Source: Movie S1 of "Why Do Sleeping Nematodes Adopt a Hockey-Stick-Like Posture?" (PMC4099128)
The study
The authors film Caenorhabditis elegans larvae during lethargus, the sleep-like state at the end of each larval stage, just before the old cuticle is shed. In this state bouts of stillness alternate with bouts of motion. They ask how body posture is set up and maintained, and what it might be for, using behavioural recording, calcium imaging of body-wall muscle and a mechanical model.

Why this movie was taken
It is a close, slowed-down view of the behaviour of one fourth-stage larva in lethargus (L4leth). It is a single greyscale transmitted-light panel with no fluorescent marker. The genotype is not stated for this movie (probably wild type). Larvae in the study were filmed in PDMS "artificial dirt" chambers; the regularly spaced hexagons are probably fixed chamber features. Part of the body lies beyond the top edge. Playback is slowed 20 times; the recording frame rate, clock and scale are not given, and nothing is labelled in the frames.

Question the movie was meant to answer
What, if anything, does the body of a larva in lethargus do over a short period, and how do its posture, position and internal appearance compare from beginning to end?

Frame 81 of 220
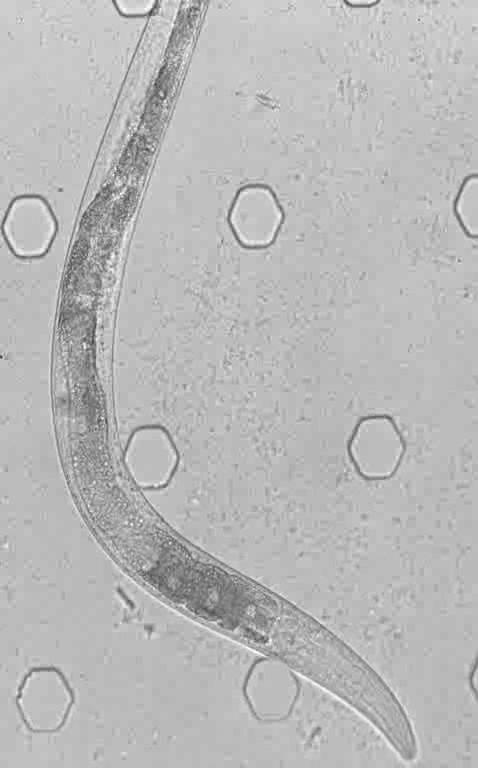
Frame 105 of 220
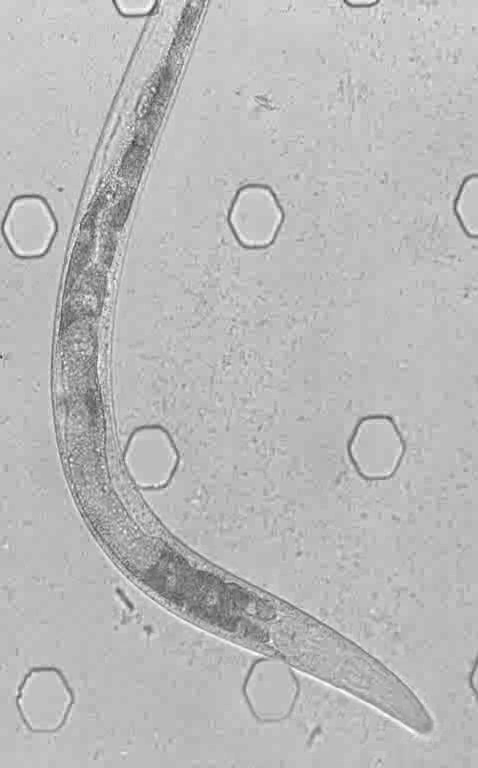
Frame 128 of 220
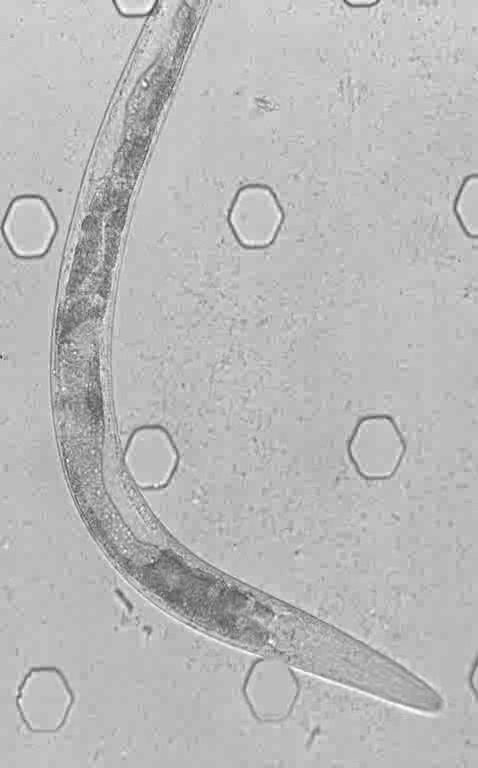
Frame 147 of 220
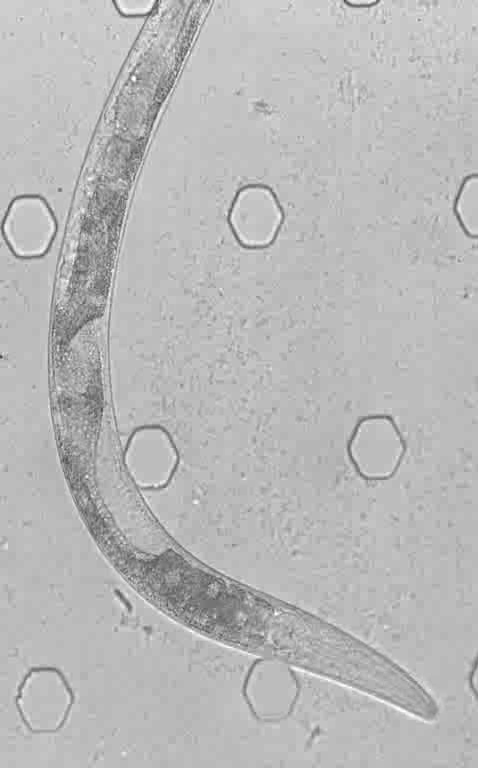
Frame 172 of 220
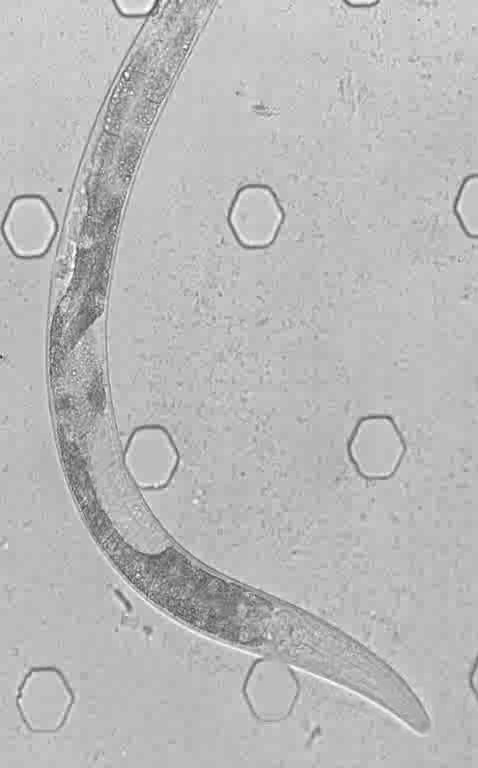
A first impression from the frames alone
The larva rolls by about half a turn inside a main bend that stays in place. Seen: the pale tissue with a small rounded body on the concave edge at mid-body disappears, and a lobed, cleft structure appears on the convex edge at the same level. The presumed gonad arm ends on the concave side with gut along the convex wall. Fine features at the bend cross in opposite directions, and the rounded gonad end keeps its level along the body. The outline barely moves. Known: sleeping larvae make 180° flips about the long axis (PMC5384828). Inference: curvature stays fixed in the chamber but moves around the body's circumference, so the concave side changes from probably ventral to probably dorsal at mid-body. A posture measure based only on outline would score this trunk as nearly quiescent.

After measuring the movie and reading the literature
Sleeping worm flips over within a fixed bend
In this one event a sleeping worm larva rolls by roughly half a turn around its long axis while the main curve of its trunk stays almost where it was, which is the "flip" that this movie was published to show.

Two things could not be tested: the roll angle itself, since no body-wall marker or focus series exists, and whether the authors' midline score would call this trunk still. One test also came out weaker than first reported. When the straightened body is compared with strict edges and no free offset, the last frame mirrors the first in 3 of 5 segments; in the other two neither orientation matches. A looser version had given 4 of 5.

The event is still clear. Early on, a small rounded body lies in pale tissue near the concave edge at mid-body. It fades as the roll begins, and from about frame 170 a lobed, cleft structure stands on the convex edge at the same level. Both are probably the developing vulva, which is inference. The presumed gonad at the main bend ends on the concave side with gut along the convex wall, and its rounded end keeps its level. In the three mirroring segments the match is better than at any wrong body level tried.

Features cross the body in opposite directions most clearly in two segments either side of the bend. At the bend itself, where the first reader placed this, movement measured mostly one way (75% against 4%), although opposing streaks can be seen. All 11 sections change over the same period, about frames 80 to 170. Background texture, brightness and position are steady.

The main bend stays between 53 and 63 degrees, and the trunk midline moves by up to about a quarter of a body width. The nose swings out about 68 pixels and returns, so the outline is steady in the trunk only.

The best explanation is a lethargus flip. An in-plane swing would reverse the bend, as the model swing does. Organs sliding inside a still wall is unlikely: in the one other animal movie, body-wall muscle changes sides, though that animal's bend also deepens. The confined-rod model rolls at fixed bend; the unconfined one does not.

The source paper says all of this: the caption names the flip, the text gives 180 degrees, Figure 1A marks the ventral side before and after, and Figure 4 models a constant bend whose direction rotates around the body. Figures 2 and 3 concern bend maintenance and flip posture. A later study describes the same behaviour and its neurons. The finding is real, essentially correctly read, based on one event, and not new.

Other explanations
1. Roll clearly short of 180°, or uneven along the body. For: 2 of 5 segments do not mirror, and the first view of the marker is slightly inside the edge. Against: marker and gonad end on the opposite side. 0.12 (a flip in any case).
2. Internal organs shifting without the body wall turning. For: no body-wall marker here. Against: the presumed vulva belongs to the body surface and changes edge; sections move together; in S2 the body-wall muscle itself changes sides. 0.02.
3. Ordinary in-plane swing. Against: the bend keeps its sign and 53-63°, whereas the model swing straightens and reverses it. 0.01.
4. Focus shift. Against: hexagons and debris unchanged; cannot mirror a profile. <0.01.
5. Splice or compression. Against: gradual change over about 100 frames, no jump. <0.01.

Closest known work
- Nearest: PMC4099128 (source; opened). Same movie, same behaviour, same fixed-bend account with rotating curvature. It does not plot roll for this clip.
- PMC5384828 (opened, passages read): 180° flips in larval sleep, mostly from one bend at low mobility, with rotation because the worm is confined to a plane. Same behaviour; differs in studying SIA neurons and ceh-24, and found no evidence for a role in molting.
- Singh and Sulston 1978: cited by both for flips; not opened.
- PMC7252393 (abstract only): different quiescence measures miss different movements; not about roll.
Left as new: only an untested remark on midline scoring.

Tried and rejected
- Mirror symmetry in 4 of 5 segments: reduced to 3 of 5 by a stricter test.
- Front-to-back wave of rolling: no clear gradient over s=40-740.
- Muscle-side intensity ratio in S2: too noisy.
- Drift, focus, brightness, duplicated frames: rejected.
- Real-time duration: frame and playback rates not available.
- Sense of rotation: near and far surfaces both in view, undecided.
- Not run: the authors' quiescence scoring, and a direct roll-angle measurement; neither is possible from this clip with the tools used.

